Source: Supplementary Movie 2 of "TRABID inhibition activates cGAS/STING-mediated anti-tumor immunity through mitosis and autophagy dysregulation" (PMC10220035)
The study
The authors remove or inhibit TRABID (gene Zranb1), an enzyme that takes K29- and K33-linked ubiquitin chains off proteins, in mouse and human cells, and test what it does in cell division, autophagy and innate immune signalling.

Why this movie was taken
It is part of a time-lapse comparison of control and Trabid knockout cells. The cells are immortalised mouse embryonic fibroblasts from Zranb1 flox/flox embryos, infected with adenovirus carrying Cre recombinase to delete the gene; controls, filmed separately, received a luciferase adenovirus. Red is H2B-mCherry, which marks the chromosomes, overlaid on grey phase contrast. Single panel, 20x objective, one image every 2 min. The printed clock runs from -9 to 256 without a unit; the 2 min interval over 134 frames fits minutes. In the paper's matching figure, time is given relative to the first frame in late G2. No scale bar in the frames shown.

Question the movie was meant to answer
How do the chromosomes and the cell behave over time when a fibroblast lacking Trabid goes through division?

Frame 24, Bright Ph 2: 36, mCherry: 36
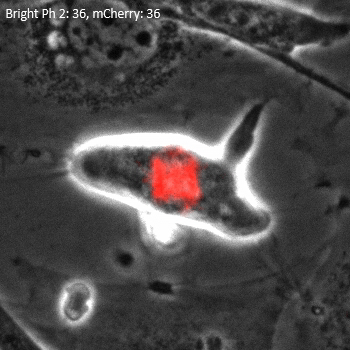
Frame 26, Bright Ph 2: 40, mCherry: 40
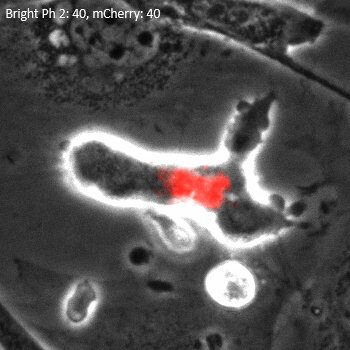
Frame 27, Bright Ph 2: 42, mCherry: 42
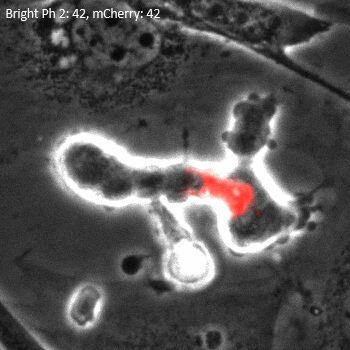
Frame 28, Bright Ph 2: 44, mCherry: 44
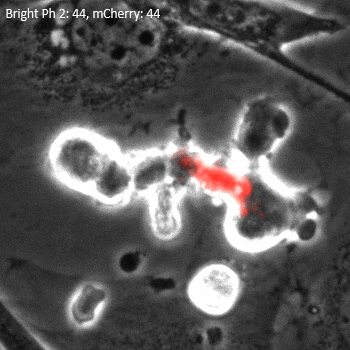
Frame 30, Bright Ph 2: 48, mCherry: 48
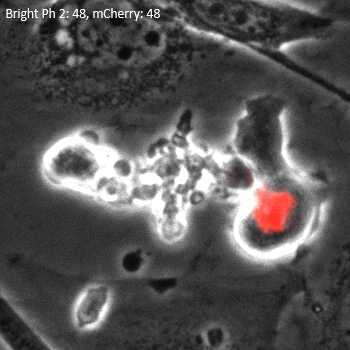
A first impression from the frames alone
Contraction starts around bulk unseparated chromatin, and nearly all of it ends in one half. Seen: H2B-mCherry goes from a plate to a square block (36 min), a stretched mass filling the waist (40-44 min), then one compact mass in one lobe (48 min). No two clean sets appear. The separately filmed control gave a clear gap within 2 min. Established: entangled sisters, uncut cohesin or faulty attachments can block separation, while furrowing follows cyclin B destruction and midzone signals. Inference: the cortex left mitosis on time while the chromosomes stayed joined. This looks more severe than a few bridges or lagging chromosomes. The bulk block with two denser poleward edges at 36 min hints that kinetochore regions moved apart while arms stayed joined.

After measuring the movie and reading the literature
Dividing cell pinches around chromosomes that never separate
In one filmed mouse cell lacking the enzyme Trabid, the chromosomes stretch lengthwise but no two sets are seen; the cell narrows around them, and almost all the visible chromosome material ends up in one half, leaving the other half without a visible nucleus.

What cannot be tested comes first. This is one cell, without a spindle, centromere or cohesin marker, so cause and mechanism stay open.

In that cell (1 of 1 in Movie 2, 0 of 4 in the others) the chromosomes never visibly form two sets. From 36 min the plate lengthens along the spindle, from 38 to 73 px by 44 min, while thinning from 56 to 23 px. The internal dip reaches only 0.2-0.5, whereas the same measure reaches 1.0 when the control and the bridge-forming knockout split. The waist falls from 77 px to 35 px and below around the mass. The mass ends as one nucleus on the right. Once the halo clears, the two largest fragments hold about 1.5% of visible red, and the left half respreads with no visible nucleus.

One frame goes against this. At 46 min the overlay shows two bodies with a clear gap. Red is lost there under the bright halo, and the paper's red-only panel at that minute is continuous, so the gap is best read as an artefact.

A failed anaphase with continuing mitotic exit is the best reading (about 58%). The added waist test weakened it. Narrowing begins in the same frame as stretching, unlike in the two other MEFs, and the chromatin lengthens more slowly than in either. Squeezing of an undivided plate therefore keeps about 30%. Overlap of two sets in projection keeps about 8%. The bright poleward edges are too clipped to show that kinetochores parted. 'On time' holds only relative to the first stretch: the waist halves about two frames later, as in the control; in absolute time this is later, with first stretch at 36 min against 30 and 32.

The event is already on show. Figure 1a's upper knockout row is this cell, labelled chromosome mis-segregation; that class makes up about 12% of knockout and 3% of control cells. In peer review it was noted that the cell has 'no anaphase', and the authors agreed that its onset cannot be identified. Supplementary Figure 1 shows large irregular nuclei with micronuclei but not this outcome. The nearest other opened paper, on SRBD1, describes a brief pull followed by collapse of the chromatin. What remains is a detail of timing and fate in one cell, with control MEFs also making errors (14%). Interest is low.

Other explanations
R1. No anaphase; contraction squeezes an unsplit plate (about 30%, raised after). For: narrowing (-10%, then -32%) and stretching start together; length rises as height falls. A reviewer also saw 'no anaphase'. Against: square block with two edges at 36 min while the waist is still 69.5 px; contraction without exit from metaphase would be unusual.
R2. Two separated sets overlapping in projection, later both in one lobe (about 8%). For: widefield 20x, clipping, frame 29 overlay gap. Against: red-only panel at 46 min is continuous; mass spans the waist at 40-44 min.
R3. The whole event is an overlay artefact (<2%). Against: red-only panels show it.
R4. Background error of immortalised MEFs or a damaged cell: compatible with all of the above and not excluded. Control MEFs show 14% mitotic errors and about 3% in this class. This concerns cause, not what happened.

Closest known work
Nearest is PMC10220035 (opened): the same cell, shown and classed.
Nearest other paper, PMC11830093, SRBD1 2025 (opened): H2B-mCherry imaging; chromatids briefly pulled apart, then collapse and decondense ('anaphase failure'), attributed to topoisomerase IIa loss. Same: brief stretch, one abnormal mass. Differs: HCT116 degron; poles drawn together; the passages read describe no deep constriction pushing the mass into one half.
PMC2525683, Topo II in fly S2 cells (opened, passages): sister centromeres fail to disjoin and go to the same pole, yet cells exit mitosis on time. Differs: organism, perturbation, chromosomes still move to poles.
PMC4686863, PICH (opened, passages): non-disjunction, aborted cytokinesis, binucleate cells. Differs in end state.
PMC4350427, CPC review (opened, passages): Aurora B loss gives segregation defects and cytokinesis failure.
PMC9726926, BRISC and Aurora B (abstract only).
Left as new: only the detail that waist narrowing and stretching start together and one half stays chromatin-free, in one cell.

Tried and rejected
Frame 29 gap as a real cut: rejected (halo clipping, continuous red-only panel). Drop in red at frames 27-31 as chromatin loss: rejected, it recovers. Poleward edges at 36 min as proof of parted kinetochores: rejected, clipped. My own earlier statements that the plate widened before the waist narrowed and that contraction lagged the stretch by 4 min: withdrawn after a check, since both begin in frame 24. Limits of a check: halo threshold, a few undefined positions, and axis angle set by eye. Searches 23 and 27-29 for separase or 'cut' precedents in mammalian cells gave no close open-access match; this does not show absence.

